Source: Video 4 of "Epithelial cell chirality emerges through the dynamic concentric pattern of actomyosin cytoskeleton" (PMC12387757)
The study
The authors culture single, isolated Caco-2 cells (a human epithelial line from a colorectal adenocarcinoma) on a substrate and image them live and fixed, to ask whether and how individual epithelial cells behave in a left-right asymmetric (chiral) way, and what part the actin and myosin cytoskeleton plays.

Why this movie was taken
To view F-actin and myosin II together in the same living cell. The cell expresses Lifeact-RFP (red, labels F-actin) and MRLC-EGFP (green, myosin regulatory light chain, labels myosin II). Three panels show the same cell: left, the merge (overlap looks yellow); middle, red alone; right, green alone. The caption contains the word "treated" but names no drug; the text cites the movie alongside control cells, so it is probably an untreated or control cell. The printed clock runs from 0 to 300 min; the frame interval is not stated for this movie. Scale bar 20 µm.

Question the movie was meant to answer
Where are F-actin and myosin II in the cell, how do their distributions compare, and how do they change over time?

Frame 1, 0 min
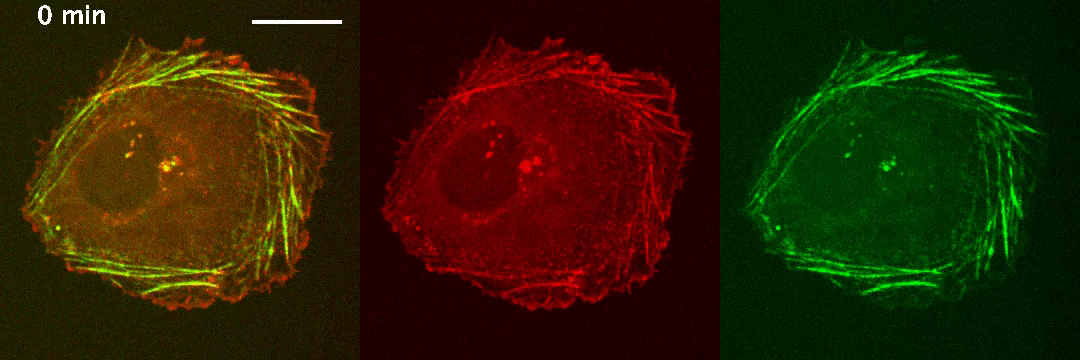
This is a single Caco-2 cell with no neighbours, so it must balance its contractile forces against the substrate alone. In adherent cells generally, actin polymerisation pushes out a thin margin, while bipolar myosin II filaments pull on antiparallel actin in bundles, usually anchored at focal adhesions. Because actin filaments are helical, such a network could in principle convert contraction or growth into torque with a consistent handedness. Following Lifeact and MRLC together should show where force can be generated and whether the system drifts or turns.

At the start the cell is well spread, roughly 65 µm across, and its contractile machinery is concentrated in a peripheral belt. MRLC decorates thick bundles that also carry Lifeact, identifying them as actomyosin stress fibres. Some run along the edge, while others cross the belt obliquely and overlap, a tilt that one frame cannot link to motion. Outside them, Lifeact marks a ruffled, spiky margin with little MRLC, consistent with protrusive actin. The interior has few thick bundles, only diffuse signal and fine Lifeact speckles, around an off-centre nucleus that excludes much of the Lifeact signal. Bright spots in both channels near and over the nucleus are probably vesicles or probe aggregates rather than contractile structures.

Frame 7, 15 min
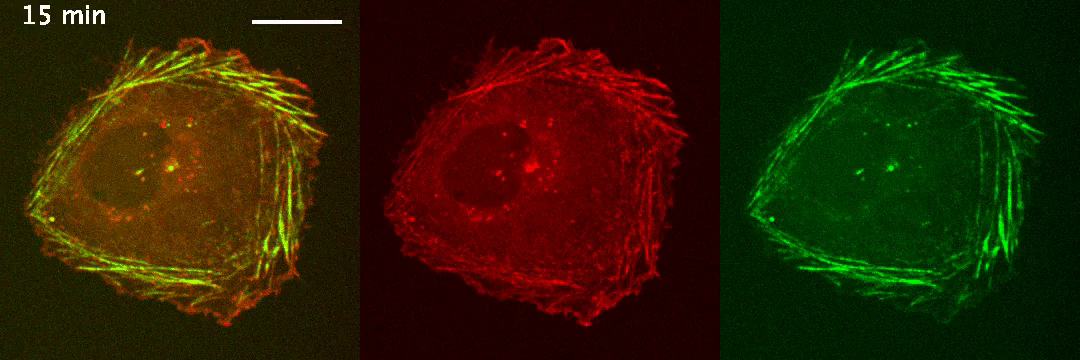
The belt keeps its overall layout over this step while its bundles are remodelled, most clearly at the lower corner. There the Lifeact-rich margin advances about 5 µm into a blunt point, consistent with actin polymerisation outrunning retraction locally. Behind it, finer, obliquely set MRLC-positive fibres now occupy a zone that held little MRLC before, so myosin II is probably joining actin left by the protrusion, although sliding of existing bundles could also contribute.

The curved bundle nearest the lower edge is replaced by a straighter, slightly more inward one. It may have been pulled straight and inward by contraction, or a different fibre may have formed, since 15 min is too long to track one bundle with confidence.

Oblique bundles on the other sides keep a similar tilt, and no net rotation can be established yet. The bright spots around the nucleus have rearranged, as mobile vesicles would.

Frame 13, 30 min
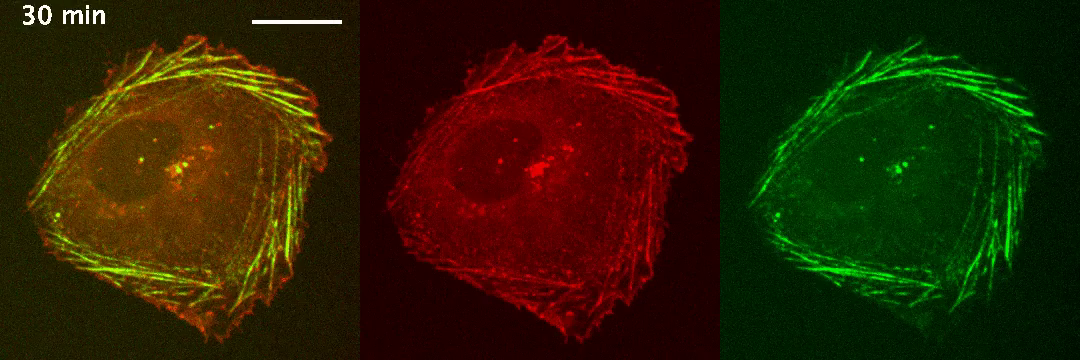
The cell keeps extending its lower corner and builds contractile bundles in behind it. The Lifeact-rich tip advances about another 4 µm and remains poor in MRLC, while a long MRLC-positive bundle on its right flank now reaches into ground occupied mainly by protrusive actin at 15 min. This supports actin protruding first and myosin II following, though a bundle sliding in would look similar. The neighbouring lower-left margin changes from lobed to nearly straight by advancing about 2 µm beside the tip, with no measurable retreat there, so new actin fills in the notch and tension need not have pulled the edge smooth.

Around most of the belt, the outer ends of the oblique bundles lie clockwise of their inner ends in this view. That gives the network a common tilt, but not yet evidence of turning. A thin MRLC line also becomes clearer inside the upper belt, perhaps a bundle assembling or moving inward. The nucleus shifts roughly 2 µm toward the cell centre, too little to establish rotation.

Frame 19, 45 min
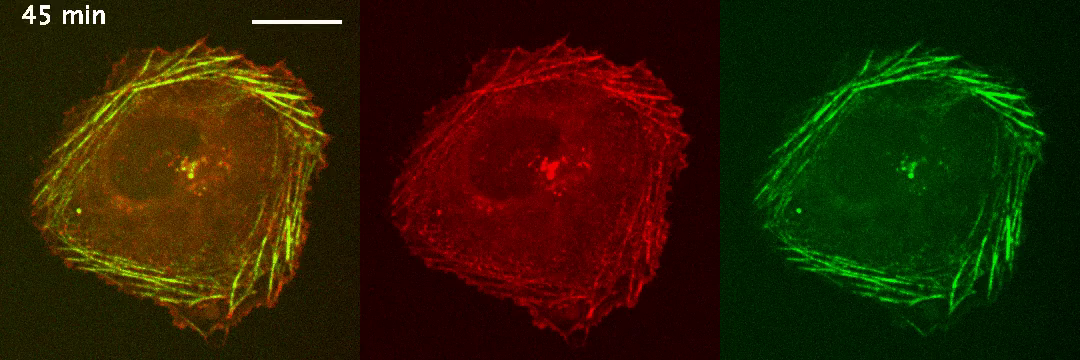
The cell reorganises its belt and moves its nucleus inward. The nucleus shifts about 4 µm toward the cell centre, and the nearby bright cluster shifts with it, so the central cytoplasm is probably being pulled or carried by flow and not just the nucleus itself. This path also has a small clockwise component, but centring alone could explain it.

Along the upper edge, the smooth inner arc gives way to straighter, overlapping bundles that meet at an angle, probably because tension is now carried between separate anchorages. Their shared tilt persists. At the left corner, several staggered MRLC-positive bundles now fan out behind a blunter margin, where one long edge bundle dominated.

The lower tip stops advancing and gives back a little ground, while its left flank bulges outward by about 2 µm, so protrusion shifts along the corner instead of ending. A short, faint MRLC line appears within that flank, as expected if myosin arrives after protrusion. The thin line inside the upper belt is no longer distinct, so it was probably transient or merged with the belt.

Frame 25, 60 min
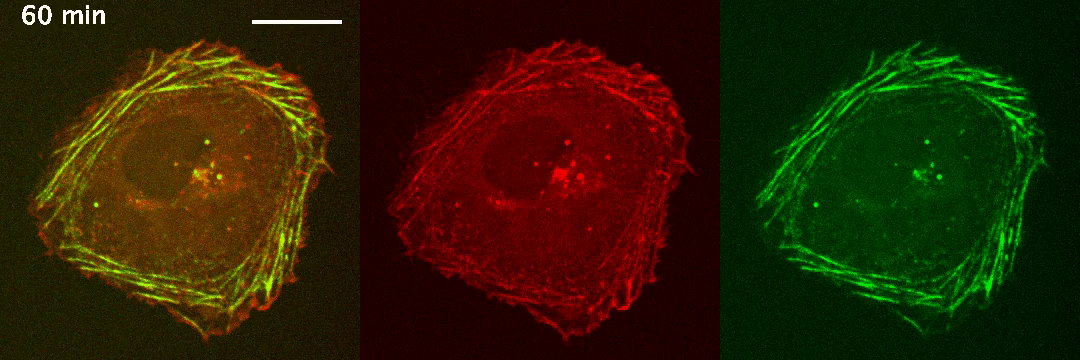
The cell now carries its contractile belt further round its inner side. On the right, fine Lifeact fibres that were short and broken line up into longer, straighter bundles along the belt's inner edge, with a matching thin MRLC line that nearly joins the inner arc at the top. This probably reflects tension aligning and linking bundles, although new assembly could look the same. The thicker outer bundles keep their shared tilt.

At the lower corner the bulge on the left flank draws in by roughly 2 µm and the edge becomes nearly straight. The MRLC line there brightens and now runs along that edge, so myosin II has probably gathered into an edge bundle that pulls the fresh margin taut; the timing fits, but the movie does not show the force. At the left corner the staggered MRLC fan opens into a gap that leaves mostly Lifeact-rich margin.

The perinuclear cluster and the Lifeact patch below the nucleus both shift about 2–3 µm toward the right side of the cell, the nucleus moves about 2 µm, and the bright spot near the left side, if it is the same particle, moves about 4 µm the same way. That fits central cytoplasm being carried along, and translation still explains it better than rotation.

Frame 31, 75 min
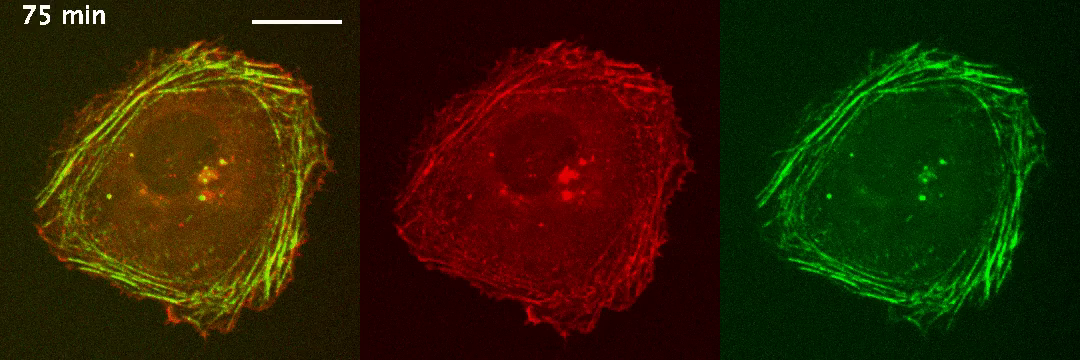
The cell is joining its contractile belt into a more continuous ring while its lower protrusion changes sides. At the upper right, the thick, crossing MRLC bundles thin out into a faint meshwork, and a clearer MRLC arc now curves inside them to meet longer bundles along the right side. Myosin II has probably redistributed onto these aligned fibres, by bundles merging inward or by turnover.

At the lower corner, the left flank pushes out a ragged, Lifeact-rich lobe by about 3 µm, and the MRLC line that edged it breaks into short pieces. The right flank, where MRLC-positive bundles now reach close to the margin, draws in by about 2.5 µm. The edge therefore advances where the myosin line loosens and retreats where myosin arrives, as local contraction would predict, although lost adhesion could also explain the retreat.

The nucleus moves about 3 µm to the right, beyond the perinuclear cluster's smaller shift. If it is the same particle, the bright spot near the left side moves right and upward. Together these motions hint at clockwise circulation in this view, but a single interval cannot separate turning from drift.

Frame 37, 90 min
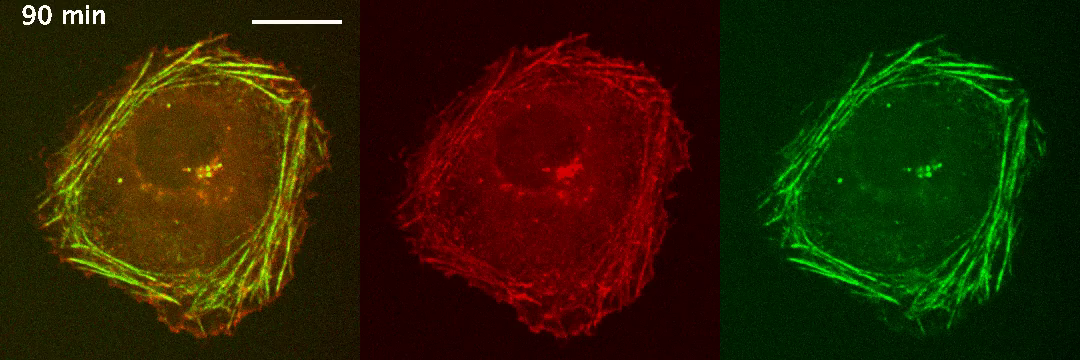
The cell recasts its belt into straighter spans meeting at corners, so my 75 min picture of a more continuous ring did not hold. At the upper right, the curved inner MRLC arc gives way to a sharp junction between the upper bundle and long, straight bundles down the right side. Tension is probably now concentrated between fewer anchorage sites, though new assembly there could look the same.

At the lower right, MRLC-positive bundles splay into a fan that meets the lower-left bundles at an angle and keeps the shared tilt. Outside it, the single ragged lobe of 75 min widens into a broad, Lifeact-rich, MRLC-poor margin, mostly on its left flank, while the right flank recovers part of what it had lost, so actin-driven protrusion is spreading along this corner.

If it is the same particle, the left spot moves another 4 µm right and upward, as clockwise flow would carry it. But the nucleus does not continue rightward and edges upward by 1–2 µm, and the perinuclear cluster compacts into a row as it shifts the same way, so whole-interior rotation remains unproven.

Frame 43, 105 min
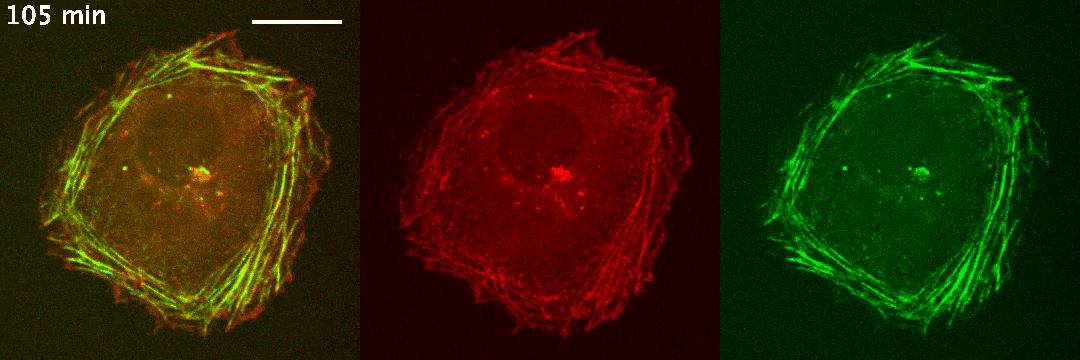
The cell draws the splayed fan at its lower right into long, nearly parallel bundles, while the sharp upper-right junction of 90 min softens into a curved belt with a finer MRLC meshwork. That junction was therefore transient, and tension is probably being rerouted as bundles align, merge and turn over. At the lower corner, longer bundles from both sides now meet in a V about 3 µm outside the former inner arc, bringing myosin II close to the cell edge. The Lifeact lobes there shrink as the lower-left margin advances a few micrometres, so protrusion has shifted clockwise; one shift is weak evidence of a travelling pattern.

The outer bundles keep their tilt. If it is the same particle, the left spot moves about 3 µm, mainly upward, while the perinuclear cluster compacts almost in place. This fits clockwise flow, but the nucleus also edges upward, and no matching downward motion is clear on the right, so local drift remains possible.

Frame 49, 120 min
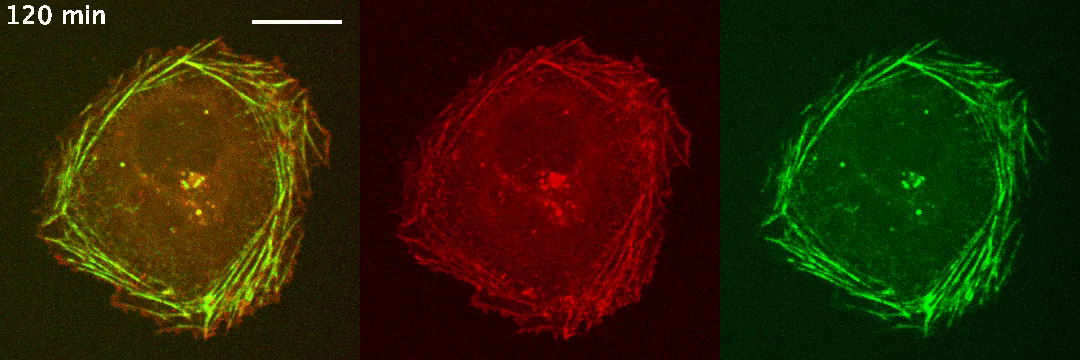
The cell gathers its contractile belt into sharper corners, and its interior gives the strongest hint yet of clockwise circulation. At the bottom, the open V of bundles tightens onto a compact, MRLC-rich node, and at the top a long inner arc leaves a pointed junction while shorter bundles splay outside it. Tension is probably converging on these corners as bundles align and merge, although earlier corners proved transient. The outer bundles keep their shared tilt, and Lifeact-marked protrusion with fine MRLC fibres broadens the lower-left margin.

If they are the same particles, a spot over the upper nucleus moves about 9 µm right and slightly down, while one below the perinuclear cluster moves about 6 µm down and left. The cluster itself shifts about 2 µm down and left. These opposed directions fit turning better than uniform drift and supply the downward motion missing at 105 min. Yet the left spot and nucleus barely move, so vesicle transport or uneven flow remains possible.

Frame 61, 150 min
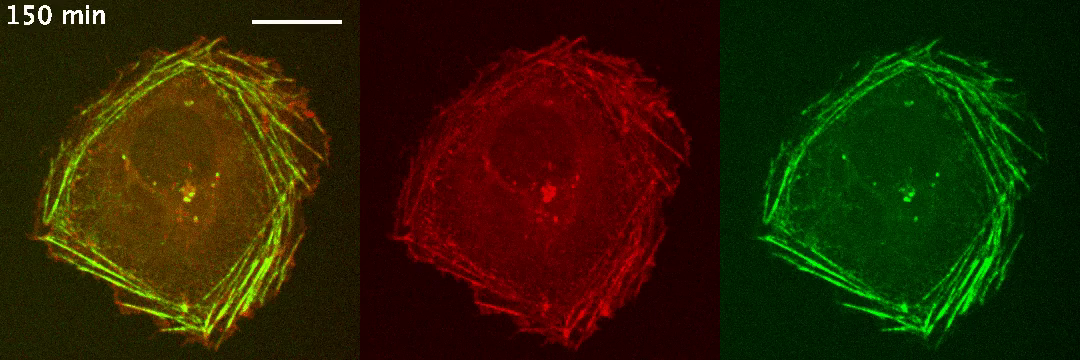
The cell straightens its belt into a roughly four-sided pinwheel, while scattered particles circulate clockwise and the bulk of the interior pauses. If its identity holds, the spot over the upper nucleus travels about 14 µm down the nuclear right flank, faster in the first half of the interval. One below the perinuclear cluster also moves about 10 µm, mostly up and slightly left. These paths circle the cell centre, but the nucleus drifts about 1 µm left, against that direction, the left spot barely moves, and the finer texture of the central cytoplasm shows no net turn. The moving spots may therefore be vesicles carried by motors, or riding a layer that slips over slower cytoplasm.

On the right, the curved belt sharpens into a corner by 135 min, then becomes a crossing of straight bundles slightly farther clockwise. The upper-right arc splays into several MRLC-positive fibres, the left corner moves outward, and the compact bottom node largely disperses, a remnant lying to its left. Tension is probably being redistributed as bundles slide and turn over. Their shared tilt persists through this remodelling, so it seems to be a property of the network rather than of particular fibres.

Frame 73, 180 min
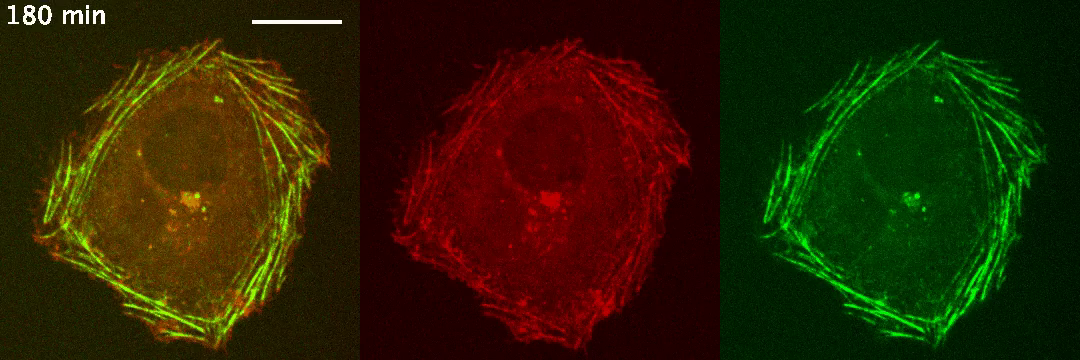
The cell keeps its tilted, pinwheel-like belt while its interior continues to circulate, though drift now contributes too. If identities hold, the MRLC-bright spot above the nucleus moves about 6 µm right, faster in the first half. Spots on the nuclear right flank move roughly 7 µm down by 165 min, and one then edges left, tracing a clockwise arc. The nucleus and left spot shift only about 3 µm right, so drift alone cannot explain the faster spots. The perinuclear cluster spreads into a row by 165 min and then compacts again, as motor-driven vesicles might.

The belt's corners do not turn together: the top and bottom junctions both move right. At the left corner, an MRLC-positive inner arc now links bundles from both sides, while the right-hand crossing smooths into a longer, gently curved belt. Upper-right bundles gather toward a pointed outer corner. Tension is probably being rerouted through merging and turnover, so interior circulation need not mean the whole belt rotates.

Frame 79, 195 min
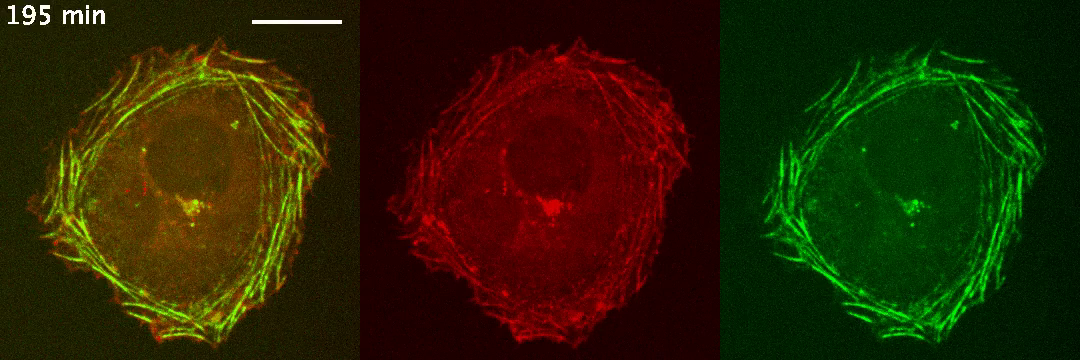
The cell rounds its four-sided belt into a more continuous ring while outer fibres keep splaying at the shared tilt. At the top, straight bundles meeting in a point give way to a long MRLC-positive arc set several micrometres inside the edge. A compact node rich in Lifeact and MRLC lies just outside it, perhaps where fibres are merging or a former junction remains. Tension has probably linked neighbouring spans and drawn them inward, though new assembly could look the same. The left corner also becomes a smooth inner arc with short fibres fanning outside it, and the bottom V opens. At the upper right, by contrast, a long fibre now bends into the right corner.

A second rounded region poor in both probes, about 11 µm across, becomes distinct at the lower left of the nucleus, separated from it by a thin, brighter strip. It could be a large vacuole, a second nucleus or a thin part of the cell; no marker here can tell.

If its identity holds, the MRLC-bright spot above the nucleus moves about 7 µm down and right, extending its clockwise arc. The nucleus and perinuclear cluster descend only about 2 µm, and the left spot barely moves, so drift again cannot account for the spot's path, though directed transport could.

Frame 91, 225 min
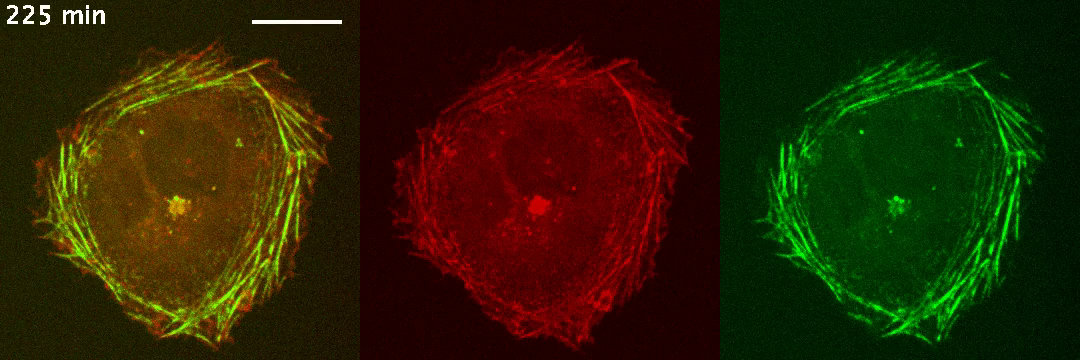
The cell breaks up the rounded ring of 195 min, so that ring was transient, while its interior gives the best evidence yet for clockwise circulation. If identities hold, the MRLC-bright spot beside the upper right of the nucleus moves about 4 µm down and then stalls; the perinuclear cluster below moves about 3 µm left; and the left spot moves about 4 µm up, mostly late. Motion in these three directions fits flow around the centre better than drift or one directed transport route.

The upper arc becomes nearly parallel MRLC-positive bundles that meet the upper-right span at a sharp corner, and the node outside it disperses. That span steepens and joins the right-side bundles at a compact junction several micrometres further inward, suggesting local contraction or rerouted tension. The top junction shifts right and the bottom crossing left, both clockwise, unlike at 180 min, though new junctions may simply be forming. Outer fibres keep their tilt.

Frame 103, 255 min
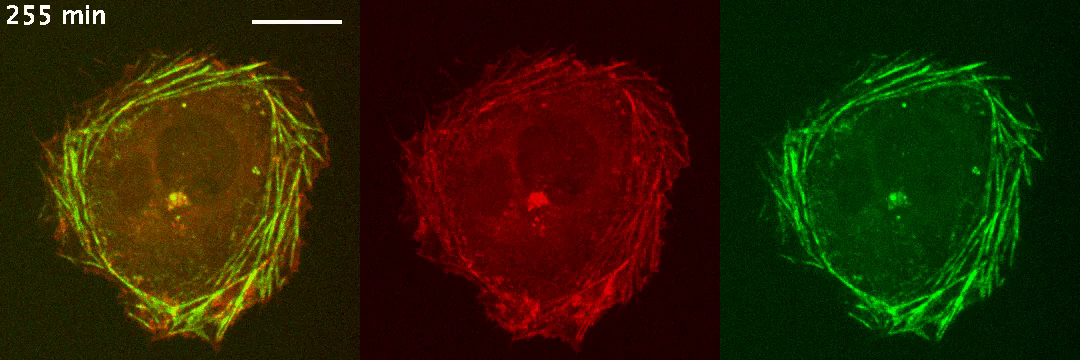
The cell's interior now shows its clearest clockwise circulation. If identities hold, the left spot moves about 11 µm right and upward over the nucleus's upper edge, faster in the second half, while the MRLC-bright spot beside the upper right of the nucleus, stalled at 225 min, resumes and descends about 7 µm at a steadier pace. The probe-poor region left of the nucleus shifts a few micrometres upward, as the same circulation would carry it. The perinuclear cluster hardly moves and the nucleus shifts about 2 µm right, so peripheral cytoplasm probably flows around a slower centre; vesicle transport could still contribute.

The belt reconnects as it circles this flow. At the left corner, MRLC-positive bundles bridge the gap toward the top, forming a continuous inner arc. At the lower left, parallel bundles narrow into one long, concave fibre as the edge draws in a few micrometres, consistent with local contraction and lost adhesion. At the bottom, Lifeact enriches in the lobes outside the V although the edge there does not advance, so actin is gathering or assembling without net protrusion. The compact right-side junction loosens into splayed fibres. The top and bottom junctions do not clearly advance clockwise, weakening my 225 min hint of belt turning, though the outer fibres keep their tilt.

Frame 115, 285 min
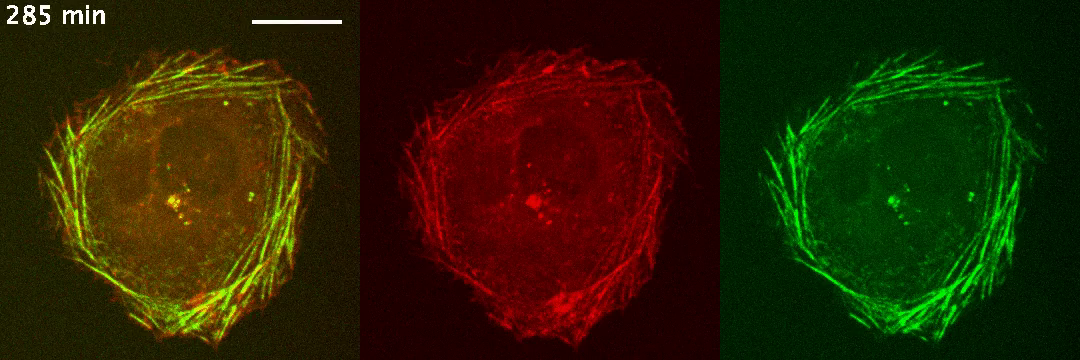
Clockwise circulation continues and now seems to slow across the interior. If identities hold, the spot above the nucleus moves about 9 µm right, most of it in the first half, rising slightly and then dipping. The MRLC-bright spot on the right descends about 5 µm with the same slowing, and the finer texture of the central cytoplasm turns about 7° in the first half but only about 2° in the second. A shared change of pace fits a common cytoplasmic flow better than independent vesicle transport. The perinuclear cluster stays nearly in place but loosens into a string of spots late on, probably vesicles dispersing, so the centre still lags.

On the right, the splayed fibres align into long, nearly parallel MRLC-positive bundles, while those outside them at the upper right fade, probably as tension draws myosin II filaments and actin into fewer tracks. At the bottom left, the lobes lose Lifeact although their edge holds, and fine MRLC-positive texture appears inside the long edge fibre. Outer fibres keep their tilt around the belt, so circulation proceeds without clear rotation of its corners.

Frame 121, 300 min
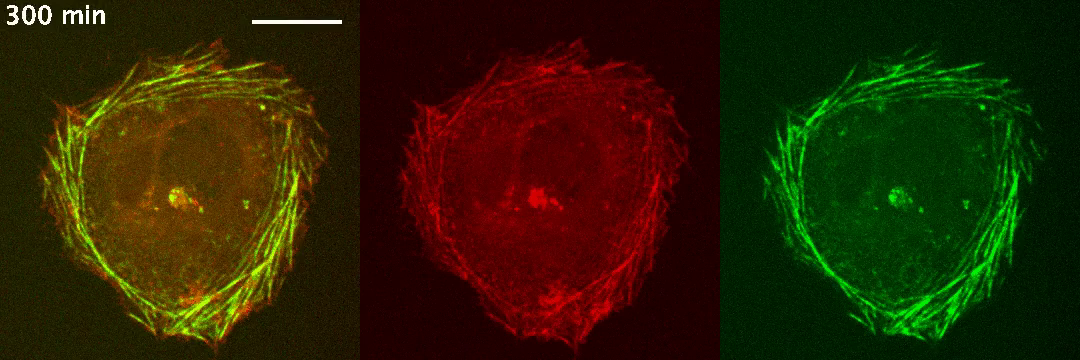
The cell's interior is still circulating clockwise, but particles do not keep one pace. If identities hold, the spot beyond the nucleus's upper edge speeds up, moving about 8 µm right and slightly down toward the upper-right belt, while the MRLC-bright pair on the right creeps only about 2 µm down and inward. The finer central texture picks up to about 4–5° in this interval, so a common flow persists, but the fastest particle outruns it; flow is probably uneven, and vesicle transport may contribute. The nucleus barely shifts, and the string of perinuclear spots gathers into a rounded cluster, so the centre still lags. The probe-poor region now lies level with the nucleus on its left side.

The belt closes at the lower left, where the left bundles and the edge fibre, previously meeting at a broken corner, now form one MRLC-positive arc. It lies slightly inward, with short fibres outside it, as expected if tension joined and straightened the bundles. At the upper right, the long fibre into the corner is lost and MRLC-bearing fibres splay outward. From first frame to last, bundles turn over, yet their shared tilt survives.

